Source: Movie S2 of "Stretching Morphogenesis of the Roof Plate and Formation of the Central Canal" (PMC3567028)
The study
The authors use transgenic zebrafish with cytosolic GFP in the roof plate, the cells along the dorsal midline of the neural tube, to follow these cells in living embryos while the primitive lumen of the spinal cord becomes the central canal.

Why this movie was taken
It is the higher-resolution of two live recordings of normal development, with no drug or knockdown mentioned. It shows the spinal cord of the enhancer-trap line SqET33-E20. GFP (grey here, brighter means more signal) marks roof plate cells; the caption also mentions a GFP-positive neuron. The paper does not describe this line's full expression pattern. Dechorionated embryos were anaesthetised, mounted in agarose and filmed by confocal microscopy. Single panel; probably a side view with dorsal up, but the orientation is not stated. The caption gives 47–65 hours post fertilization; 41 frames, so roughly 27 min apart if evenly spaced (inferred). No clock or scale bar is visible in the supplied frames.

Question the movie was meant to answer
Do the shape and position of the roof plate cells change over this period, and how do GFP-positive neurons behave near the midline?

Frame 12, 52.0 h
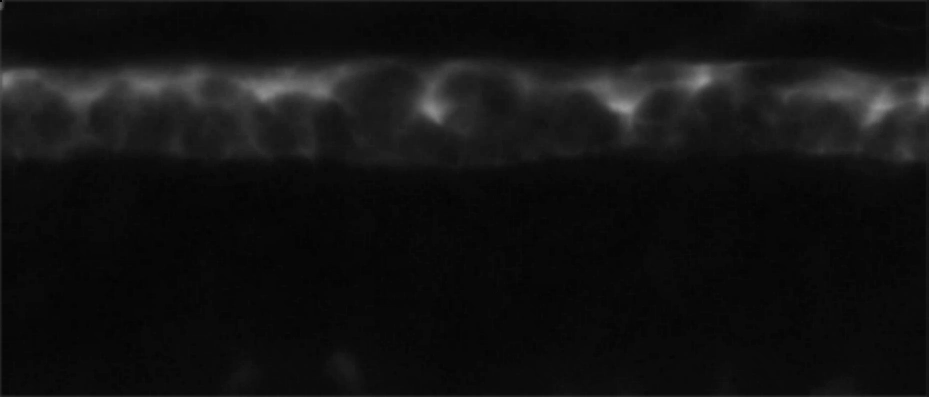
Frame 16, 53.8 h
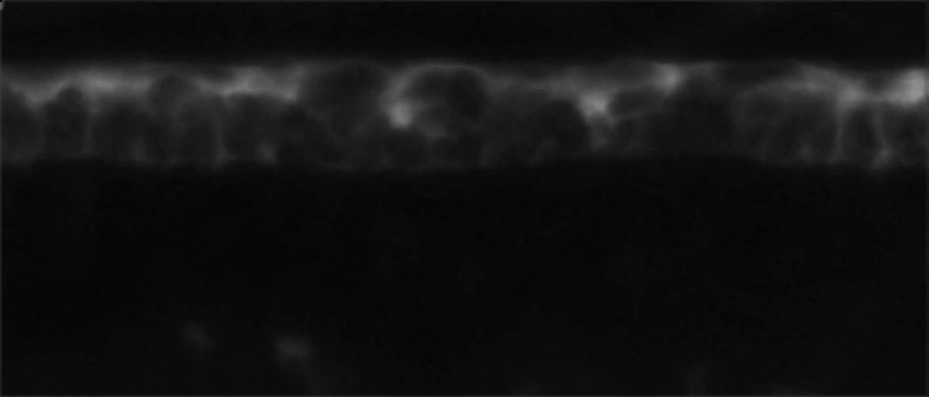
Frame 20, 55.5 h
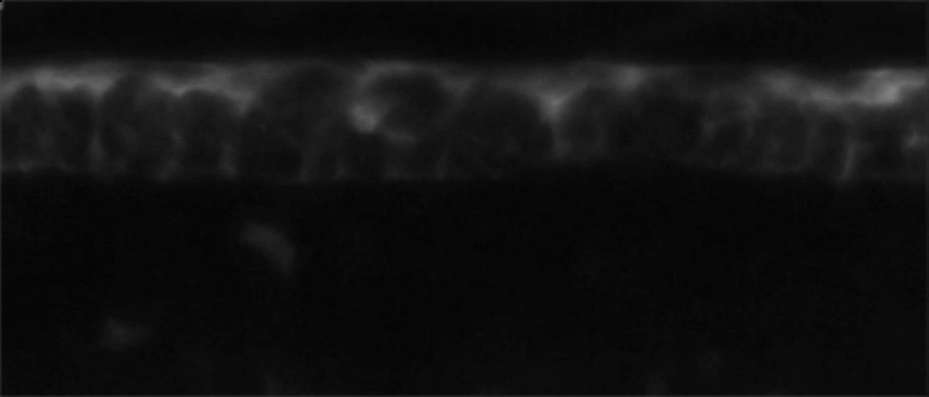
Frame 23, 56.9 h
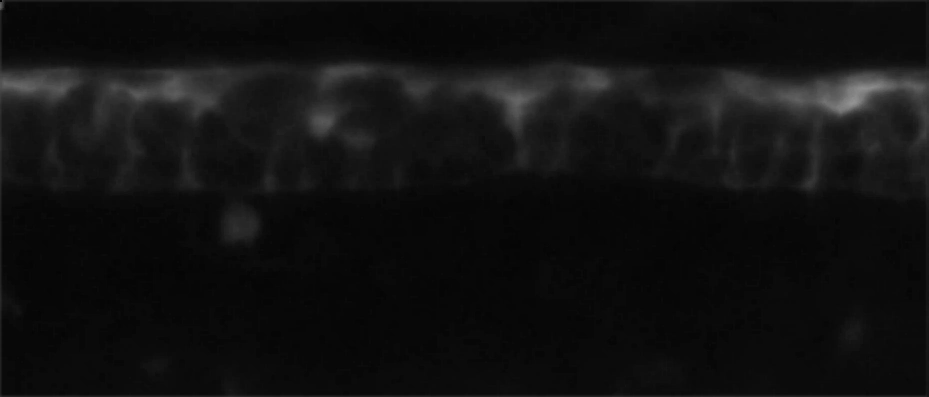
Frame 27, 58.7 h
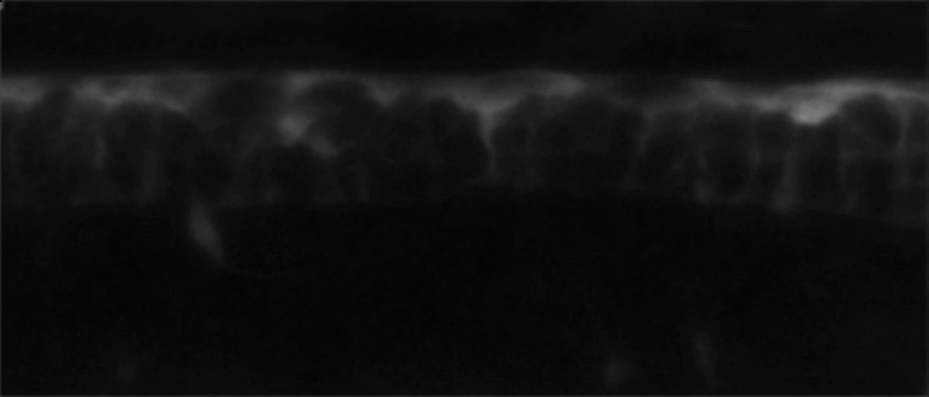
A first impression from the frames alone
Roof plate cells turn from a shallow band into a palisade of long thin processes while their main cytoplasm stays dorsal. Seen: from about 52 h strands span the layer. Its lower edge then sinks away from the dorsal edge until about 64 h, and the brightest cytoplasm stays dorsal throughout. Known: other work reports roof plate cells elongating as the lumen shrinks. Inference: the cells remodel from compact to radial-glia-like without moving their bodies. Whether the ends are pulled by a receding lumen or push ventrally themselves is open, because the lumen is unlabelled.

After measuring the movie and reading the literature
Roof plate cells stretch into a palisade
In one filmed fish, from about 50 to 64 hours, the cells along the top midline of the spinal cord stretch downward into a fence of thin processes while most of their brightest content stays at the top, which is the main result the source paper already reports.

Limits first. The main movie is one fish, one plane, with no lumen or nuclear label, so cause and nuclear movement cannot be tested, and a z-stack test against tilt cannot be run.

What is seen is real. The labelled roof plate starts as a shallow band around rounded dark profiles and ends as thin strands between tall dark columns. Following the same tissue, all 9 of 9 segments thickened, by 1.49 to 1.86 times, while spacing along the cord grew only 5%. The pooled median rose from 93-98 px to 157 px at 64.1 h and levelled. The GFP peak stayed 22-29 px below the dorsal edge in 41 of 41 frames, and the top 40 px always held just over half of the layer's GFP.

Three measurements narrow the reader's wording. Six of nine segments were already thickening before 52 h, so onset is gradual, about 49-52 h. The centroid of GFP moved about 10 px ventrally, so 'most of the bright cytoplasm stays dorsal' is right but 'nothing moves' is not. And a corrected strand test finds spanning partitions in 6 of 11 frames before 52 h, loses them in most frames until about 56 h, then finds them in 17 of 18 frames. Thus 52 h is not the moment strands appear.

Movie S1, a second fish, agrees when pooled: the palisade edge descends from 36 px at 56 h to 50 at 68 h. Segment by segment the tracker is clean in only 3 of 10 places. A deeper line holds its depth after 54 h, which speaks against whole-cord growth, though it had moved earlier.

The best explanation is that cells anchored to the lumen lengthen as it retreats. This rests on the authors' sections: short wedge at 48 h and long process at 72 h, endfeet at the apical markers, and loss or gaps of the palisade in pard6gb, mib, Zic6-depleted and Rock-inhibited fish. Whether the cells are mostly pulled is inferred, about 0.6; Rock dependence and ratcheting in mouse and chick leave room for active growth.

None of it is new. The paper's title result, text, Fig 2, Fig S1P and this movie's caption report it, and a 2021 review already states the pull-or-push question as open. Only an hourly curve is unplotted, and it adds little.

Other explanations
1. Focus or tilt revealing existing full-length processes (0.05). For: drift, dim sub-band in frame 1, spanning partitions in frames 5-10, no z-stack. Against: 9 of 9 segments thicken over 12 h, second fish agrees, authors' orthogonal sections show short wedges at 48 h.
2. Zoom, display or bleaching (0.02). Along-cord spacing changes only 5%; dimming would thin the layer. Bleaching does weaken the intensity-based statements.
3. General cord growth (minor part, 0.1). In Movie S1 a deeper line stays at 76-80 px from 54 to 72 h while the palisade edge descends; but the same line moved from 70 to 80 px between 43.5 and 54 h, and its identity is unknown.
4. Bodies moving ventrally (0.04). Peak fixed; centroid moved about 10 px; nuclei untested.
5. Active ventral growth as main cause (0.4): not decided.

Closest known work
Nearest: PMC3567028 (source, opened): same observation, same movie, same interpretation.
PMC8395932 (review, opened at passages): roof plate cells stretch while keeping contact with canal and pia; says whether they elongate or are pulled is open. Differs: review, mainly mouse.
PMC7108746 (opened at passages): live mouse/chick slices; midline glia thin and elongate, endfoot ratchets down. Differs: species and mechanism.
PMC6956438, PMC5717339: search openings only.
Left as new: nothing beyond the hourly curve.

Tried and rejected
Half-height lower edge: fails once strands dim. Fixed-column gradient: hops. Half-maximum width in Movie S1: sees only the dorsal band, unchanged at about 20-28 px. Strand counts: rise only 15-18 to 17-22 and new tissue enters, so no claim. First coherence null: compared a maximum over shifts with single shifts; replaced in a check, which weakened the pre-52 h claim. Segment tracking in Movie S1: clean in 3 of 10.

